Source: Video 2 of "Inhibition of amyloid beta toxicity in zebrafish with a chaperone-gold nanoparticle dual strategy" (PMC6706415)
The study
The authors inject human amyloid beta 42 (Aβ) peptide into the cerebroventricular space of 5-day-old zebrafish (Danio rerio, AB wild-type) larvae to build an Aβ model, and test casein-coated gold nanoparticles in it. Larval behaviour is one of the read-outs.

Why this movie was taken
Videos 1-3 are cited together for the tapping and posture observations on larvae given different Aβ doses (0.07-1200 fM per larva, as the paper writes it). Larvae sat in a 96-well plate that was tapped gently, about once per second; response to five consecutive taps and swimming position were scored. The frames show one small larva near the edge of a round well, in plain transmitted light, with no fluorescent marker, in a single panel; the well shifts within the field between the first and last frames. There is no printed label, clock or scale bar. Unsure: whether this larva is Aβ-injected or a control, its dose and the day after injection.

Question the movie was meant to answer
How does the larva behave when its well is tapped, and how does it hold its body in the water?

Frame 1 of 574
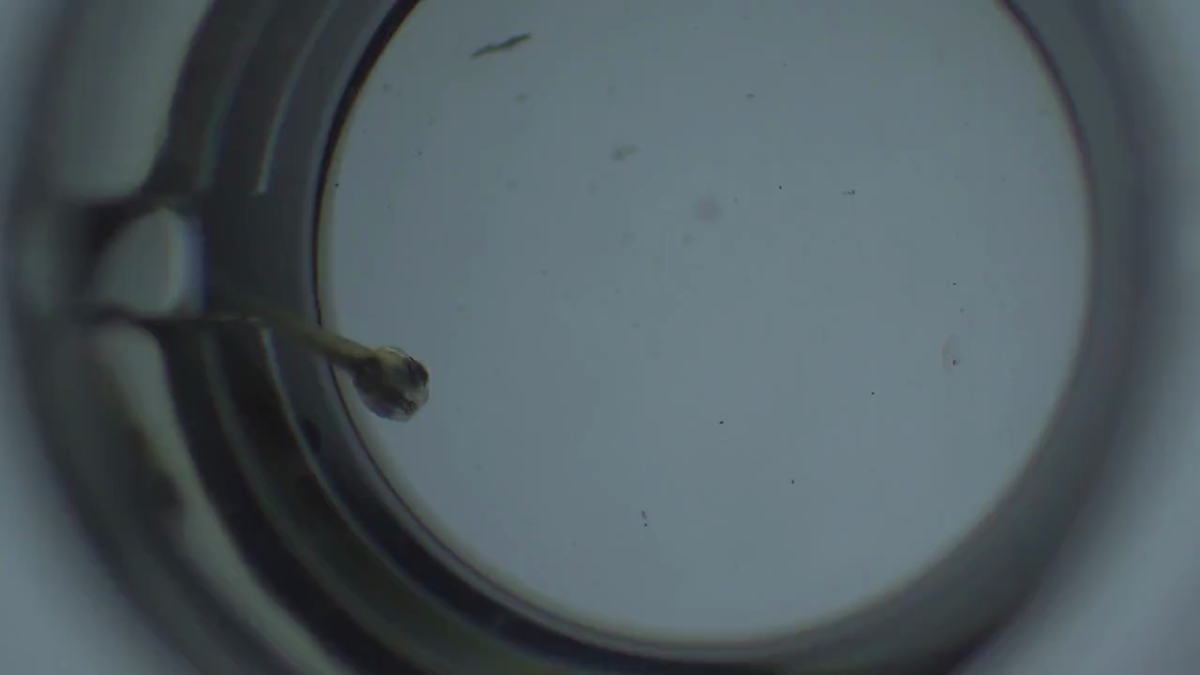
The system is a zebrafish larva whose ears, hindbrain and trunk muscles together produce escape and balance. In healthy larvae, a tap on the well shakes the otoliths and excites hair cells of the inner ear, with the lateral line contributing. The eighth nerve then drives the hindbrain Mauthner cells, whose axons cross and fire motor neurons on the opposite side, bending the body into a C within roughly ten milliseconds before it swims away. Posture depends on a related loop, in which the utricle reports tilt, vestibular neurons correct it through trunk and fins, and an inflated swim bladder supports buoyancy. Aβ in the ventricles could disturb these circuits, so repeated taps test both arousal and motor output. Taps about a second apart can also habituate a normal larva, so one missed response would not prove a deficit.

Here the larva rests at the well's edge, its broad head facing the open water and its thin trunk and tail reaching back toward the wall. The body is nearly straight with only a gentle curve, so no C-bend is under way. A dark pigment network lies near the middle of a pale head, with one eye at its edge. This looks like the underside seen obliquely, so the larva is probably already rolled well away from upright if the camera is above. A single frame cannot separate quiet rest from impaired responsiveness.

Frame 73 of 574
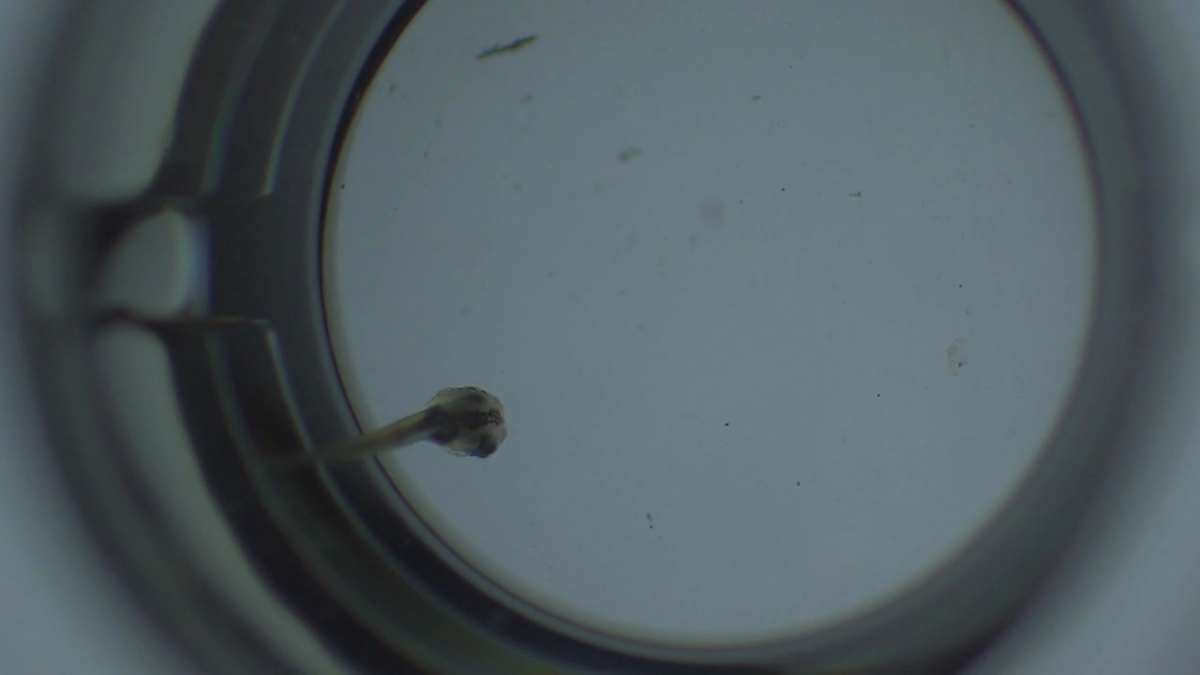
The larva reorients in two phases, one abrupt and active, the other slow and probably passive, and the slow phase rolls it belly-up. At frame 11 the head and trunk jump to a new heading within a single frame, and the tail goes on swinging for a few frames. The well and its specks stay still, so a motor burst driven by hindbrain and spinal circuits explains this better than moving water. No C-bend is caught and no tap is seen, so the burst was probably spontaneous, though a faint tap could go unseen. It leaves the larva side-on, with one eye, the pigmented back and the pale belly with the dark swim bladder in profile.

The larva then pivots slowly with its trunk almost straight. The pigmented back turns out of view and the pigment network on the underside moves to the middle of the head, with a fainter eye on each side. The body has therefore rolled from side-on to belly toward us, which is upside down if the camera is above. This is the opposite of a vestibular correction. In other larval zebrafish the upright posture is probably unstable in roll and held by frequent small corrections (PMC10006170), so passive drift without such correction is likely. The tail blurs away from the sharper head, suggesting a pitched body too. A small shift of the plate near frames 49-52 evokes no visible bend.

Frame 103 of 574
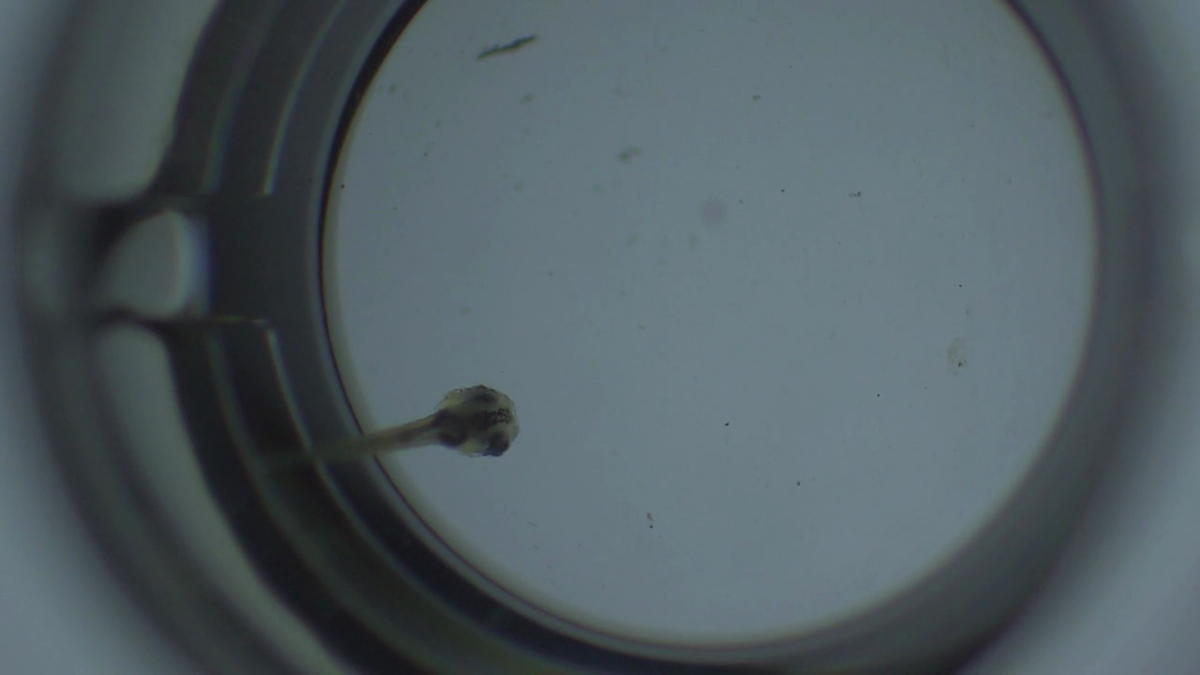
The larva has stopped its fast reorientation and now only creeps head-first away from the wall, by a fraction of a head length. The movement is slow and smooth, the trunk stays straight, and no C-bend or tail undulation appears. The spinal motor circuits therefore show no sign of a swim bout, although a bend lasting only milliseconds could fall between these views. Residual drift after the earlier turn is the simplest explanation. Weak pectoral-fin strokes, too fine to resolve here, or a small change in pitch that lengthens the body's projection could look the same.

The roll has stopped with the underside still facing us: the dark pigment network stays in the middle of the pale head, with an eye to each side. The larva is therefore resting roughly belly-up if the camera is above. The tail remains much blurrier than the head, so the body probably stays pitched as well, and no vestibular righting is visible. If a tap fell in this interval it evoked no visible escape, but none can be identified, so this quiet cannot be scored as a failed response.

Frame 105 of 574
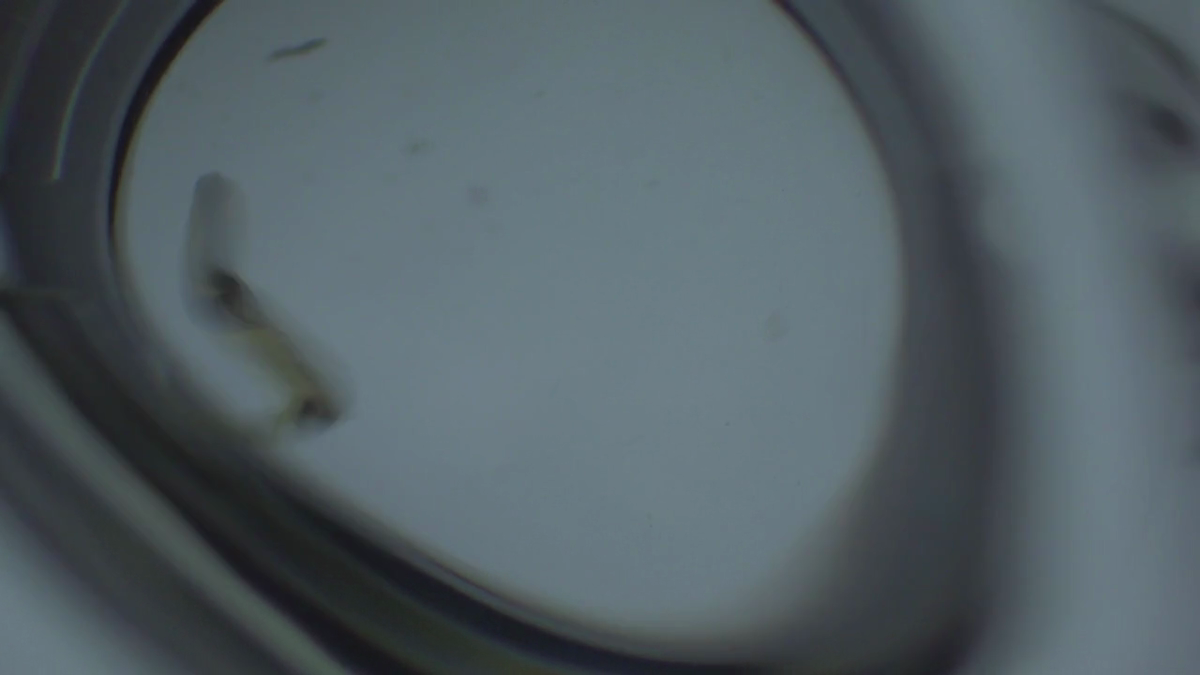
The larva reacts within a single frame to what is very probably a tap, and this is the first stimulus whose timing can be read. It lies still and straight through the preceding frame, then the whole well jolts and the animal becomes a sharply angled, smeared streak along the wall. Specks in the well shift but stay compact, so the larva has moved more than the plate alone explains.

A fast, strong trunk bend fits an escape: inner-ear hair cells probably excited the Mauthner cell or related hindbrain neurons, which contracted the muscle of one flank. If so, hearing, hindbrain and spinal output still work in this animal, whatever its posture.

The well moved while the image was being read out, which skews it and may exaggerate the bend, and sloshing water could also have thrown the larva. Head and tail cannot be assigned securely, so a C-bend and its direction remain unproven.

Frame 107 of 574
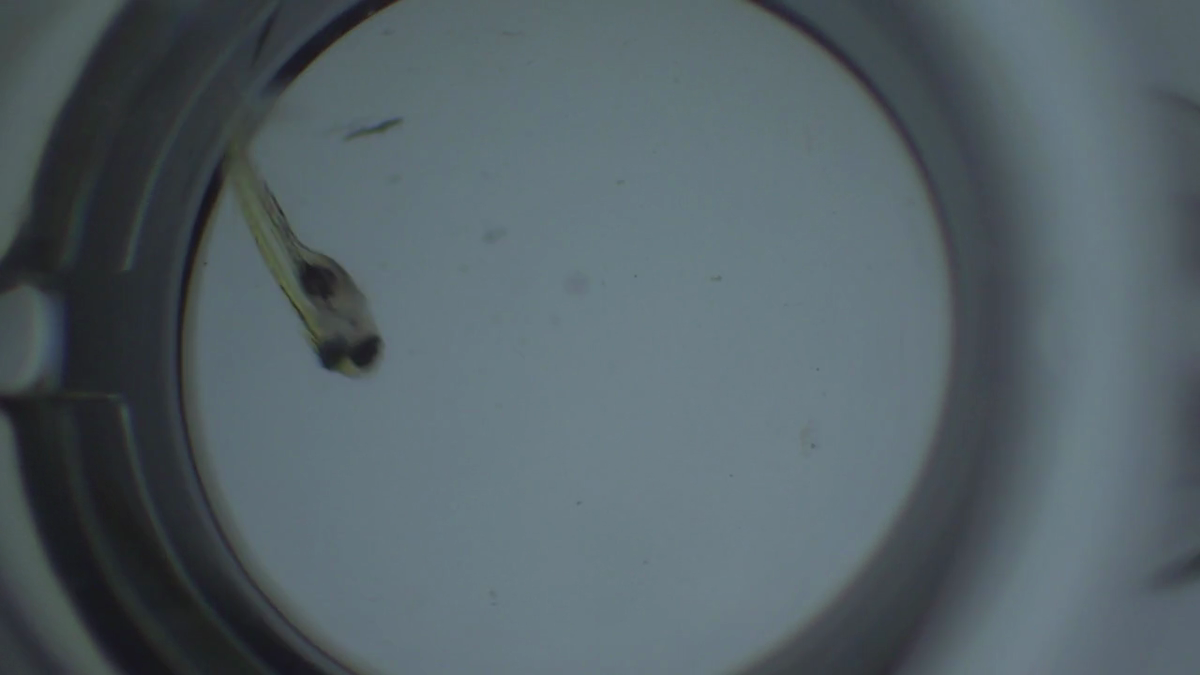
The larva is driving itself with its own muscle: it bends hard, turns and straightens within two frames, so the escape reading of the last note gains support. One frame after the jolt the head lies at the wall beside the dark fibre, while the pale trunk and tail appear to fold sharply back along the rim. The well is now far less skewed, so image distortion cannot explain this bend, though refraction at the wall may distort the tail. A frame later the body is straight and the head points a different way, well clear of the fibre. Strong contraction of one flank, then the other, probably did this through hindbrain and spinal circuits; whether the Mauthner cell fired cannot be told, and water movement may have helped.

The posture is also changing: the larva lay belly toward us before the tap, but now both eyes, the dark region probably at the swim bladder and a bulging belly lie beside the pigmented dorsal edge, so it is more nearly side-on. The roll was there before the escape and is not caused by it; if anything the escape has begun to reduce it. The motor response therefore works while upright balance is not yet restored.

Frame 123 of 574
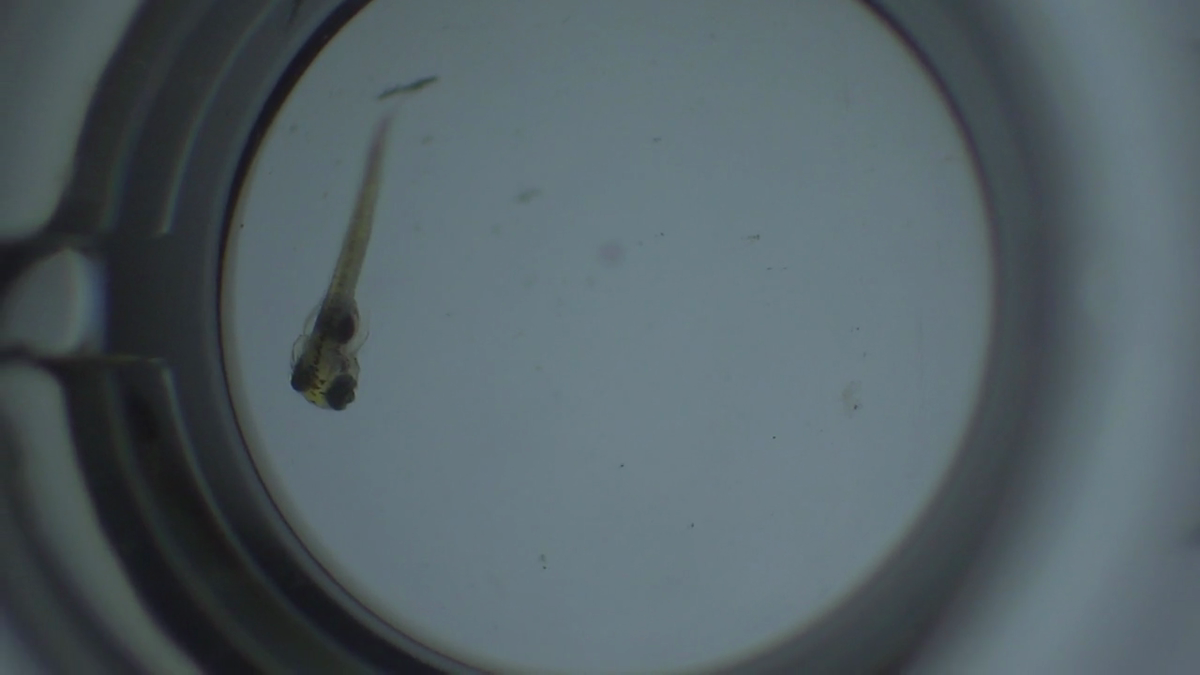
The larva keeps swimming for a few more frames and rights itself, so the escape ends nearer to upright than it began. At frame 108 the belly still shows beside the trunk. By frame 109 the rear of the tail bends strongly, and the head turns until both eyes flank its pigmented, spotted top. By frame 110 the tail is only gently curved and the head has moved between one and two head lengths from where it was at frame 107. A pale pectoral fin then spreads on each side. The roll is thus removed during active tail strokes, which points to working vestibular control: the utricle and hindbrain probably recruited trunk muscles, perhaps with the fins, to cancel the tilt. "Upright" assumes a camera above the well, and the swim bladder sits off the midline, so a slight roll may remain.

The trunk's residual curve then straightens, and no further bend appears. The head eases back tailward while the body shortens slightly, which fits passive drift, fin braking or a small pitch change; the fading tail supports some pitch. The plate starts to slide from about frame 117, without another sharp jolt, so this quiet is not a missed tap response.

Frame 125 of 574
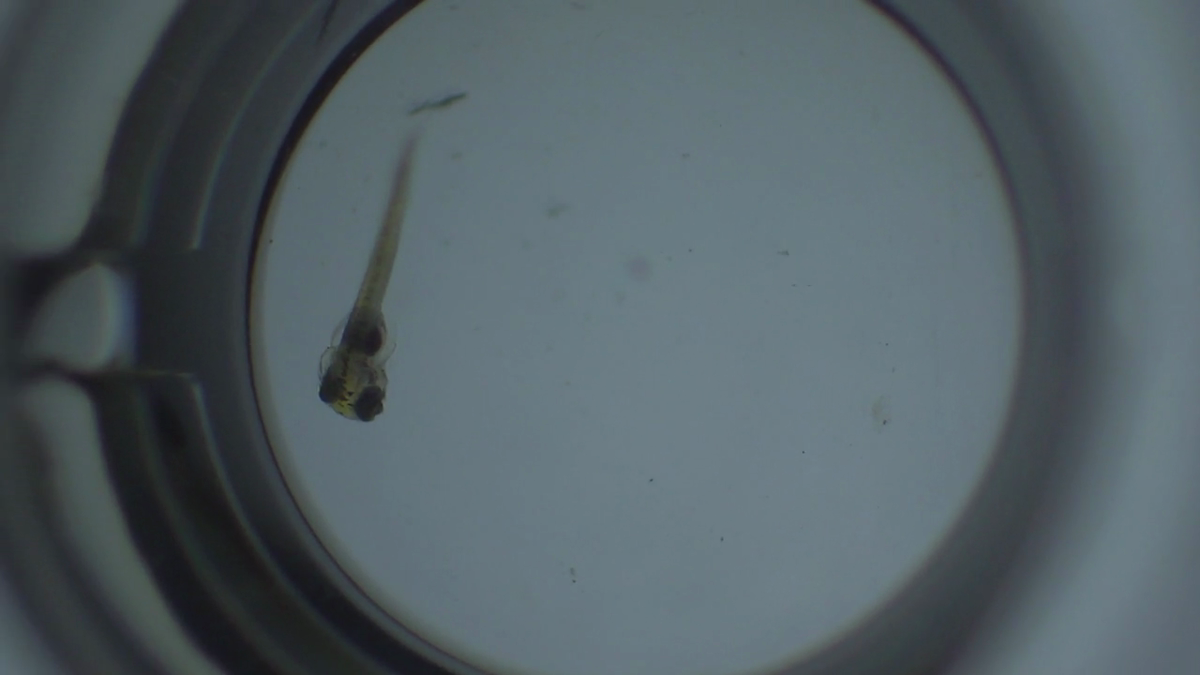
The larva has not answered a sudden quickening of the plate's movement by the time of this frame. The well has been sliding since about frame 117, and in the last frame it lurches about three times faster, carrying the larva with the fibre and specks, almost unchanged in its place among them. The trunk stays straight and sharp, with no C-bend or tail stroke, so no escape command has visibly reached the flank muscles.

Because it falls within a longer slide, this is more likely handling of the plate than a clean tap, though a tap cannot be excluded. It is also far weaker than the jolt at frame 105. It cannot be scored as a missed response: a Mauthner-driven bend usually begins within about ten milliseconds, but slower startle circuits can take several tens, and the bend could still follow. If it stays absent, a weak stimulus, habituation or a motor refractory period would need excluding before blaming Aβ.

Posture holds through the shift. Both eyes still flank the pigmented head, the pectoral fins stay spread, and the swim bladder remains off the midline, so the slight roll persists without growing.

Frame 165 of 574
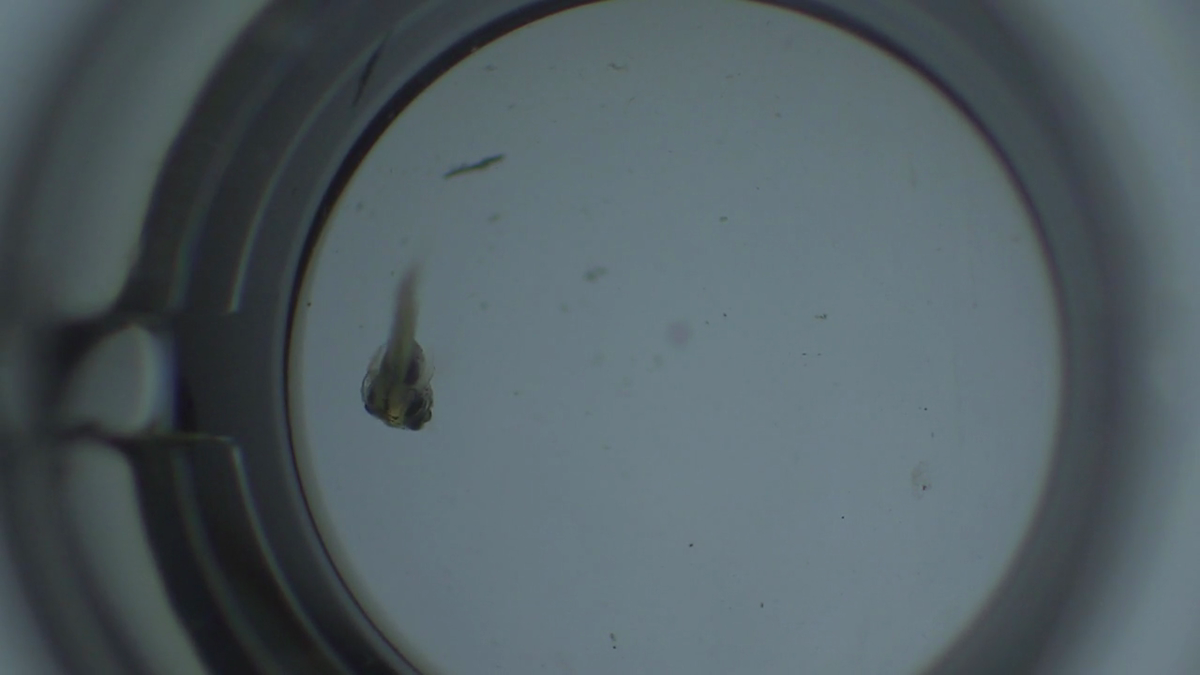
The larva loses its level posture while it rests, tipping in pitch so that its body comes to stand steeply in the water. The body looks steadily shorter, faster toward the end, until it is little more than half its length just after the escape. The tail blurs out of focus, and the snout and tail draw together, as if the body were turning about a point near the swim bladder. The trunk stays straight and the heading barely changes, so a bend cannot explain the shortening.

Slow passive torque is probably the cause. In other larval zebrafish, a front-heavy body pitches nose-down between swim bouts until vestibular circuits trigger correction (PMC12667949). That direction would fit here, because the trunk begins to overlap the back of the head, but the view does not settle it. The balance recovered at frame 123 therefore did not last, although the pectoral fins remain spread.

The plate's slide goes on to about frame 131 and evokes no visible escape, and the unchanged heading makes a missed bout unlikely. Such handling is a poor test of the startle circuit, and habituation remains possible, so this does not implicate Aβ.

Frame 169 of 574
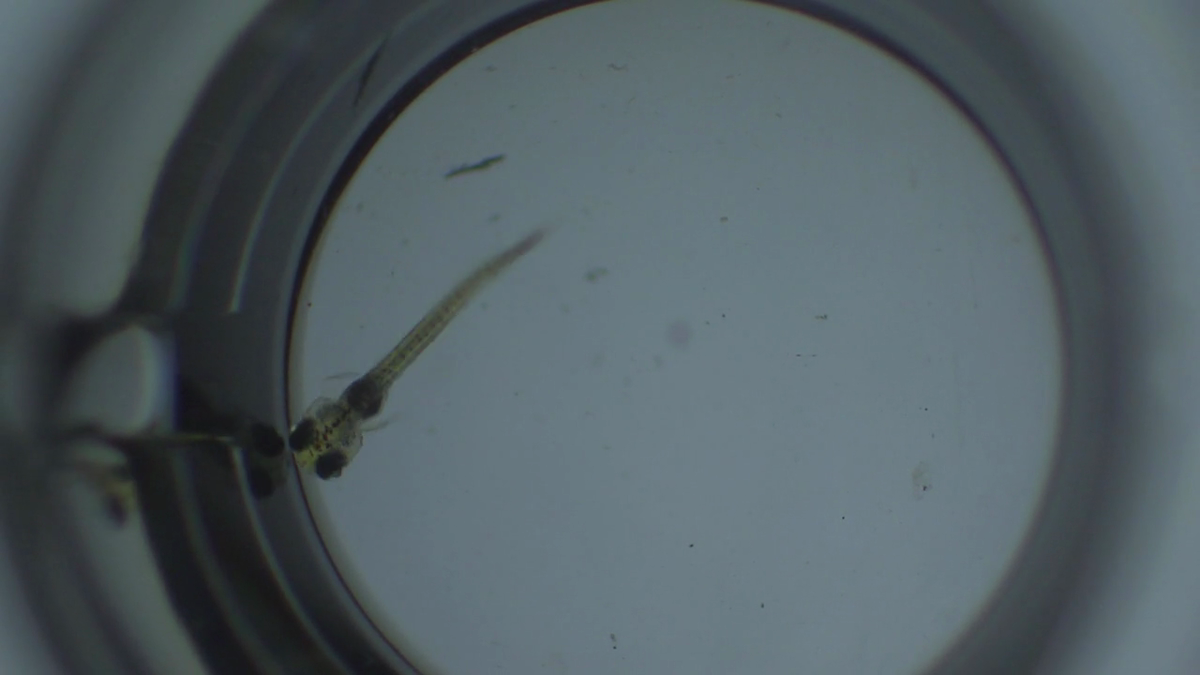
The larva breaks its rest with a short swim bout that turns it and restores level posture. The tail starts bending while the head is still in place. It then curls to one side, swings to the other and straightens, all within four frames. Such alternation means spinal circuits contracted one flank and then the other, pushing the head roughly a head length to the wall and turning it by perhaps 45 degrees.

The body's visible length about doubles and most of the tail comes into focus, so the steep pitch is gone. The eyes flank the pigmented head, the swim bladder lies near the midline and the pectoral fins are spread, so the roll is small too.

The well and fibre stay still, which makes a strong tap unlikely, though a faint one could go unseen. In other larval zebrafish, vestibular sensing of pitch instability triggers corrective bouts; that is probably what happened here. This larva can therefore correct its posture, but only intermittently.

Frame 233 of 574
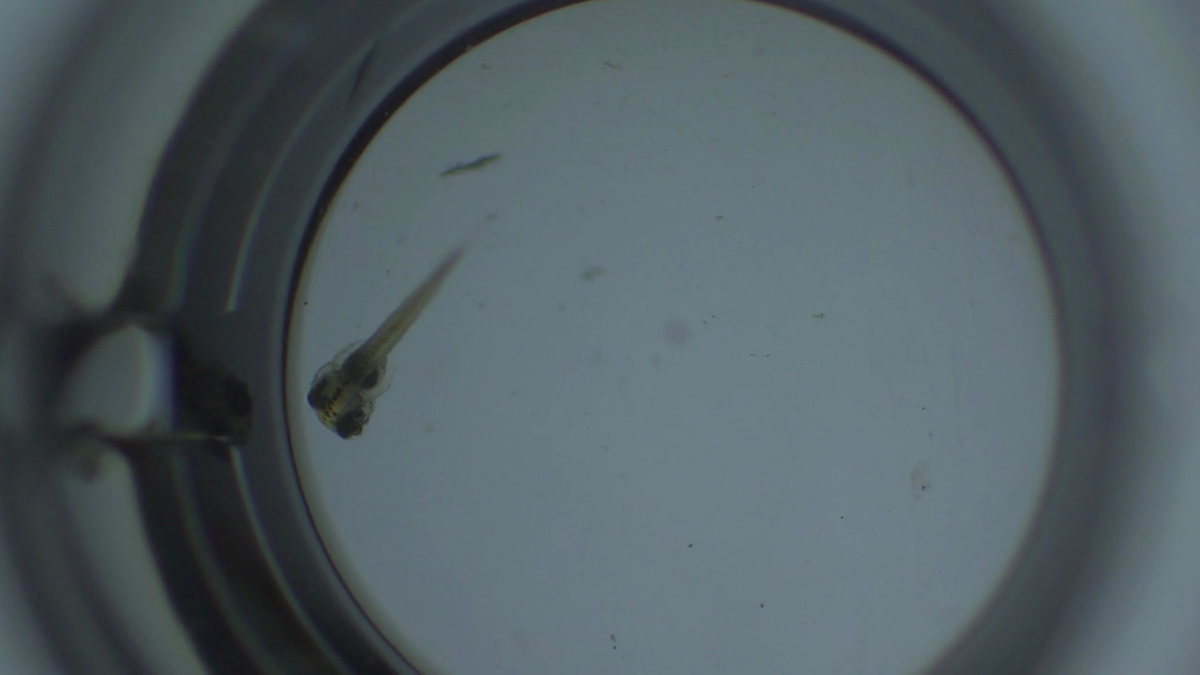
The larva stops swimming and slowly loses its level posture again, which strengthens the idea that it stays balanced through intermittent bouts rather than by holding steady at rest. Its snout eases back from the wall while the tail tip draws in toward the head, so the visible body shrinks to roughly two-thirds of its length. The trunk stays almost straight on an unchanged heading and the tail blurs progressively, so renewed pitching explains this better than bending or backward swimming. As before, passive torque is the likely cause, but whether the head tips up or down remains unclear.

The body also rolls a little: the swim bladder shifts off the midline, although both eyes still flank the pigmented head. The pectoral fins remain visible beside the body but do not visibly stop the drift.

No sharp jolt of the well is seen, so this quiet is no missed tap response. In other larval zebrafish, such drift between bouts is normal, so it is not by itself evidence of Aβ damage.

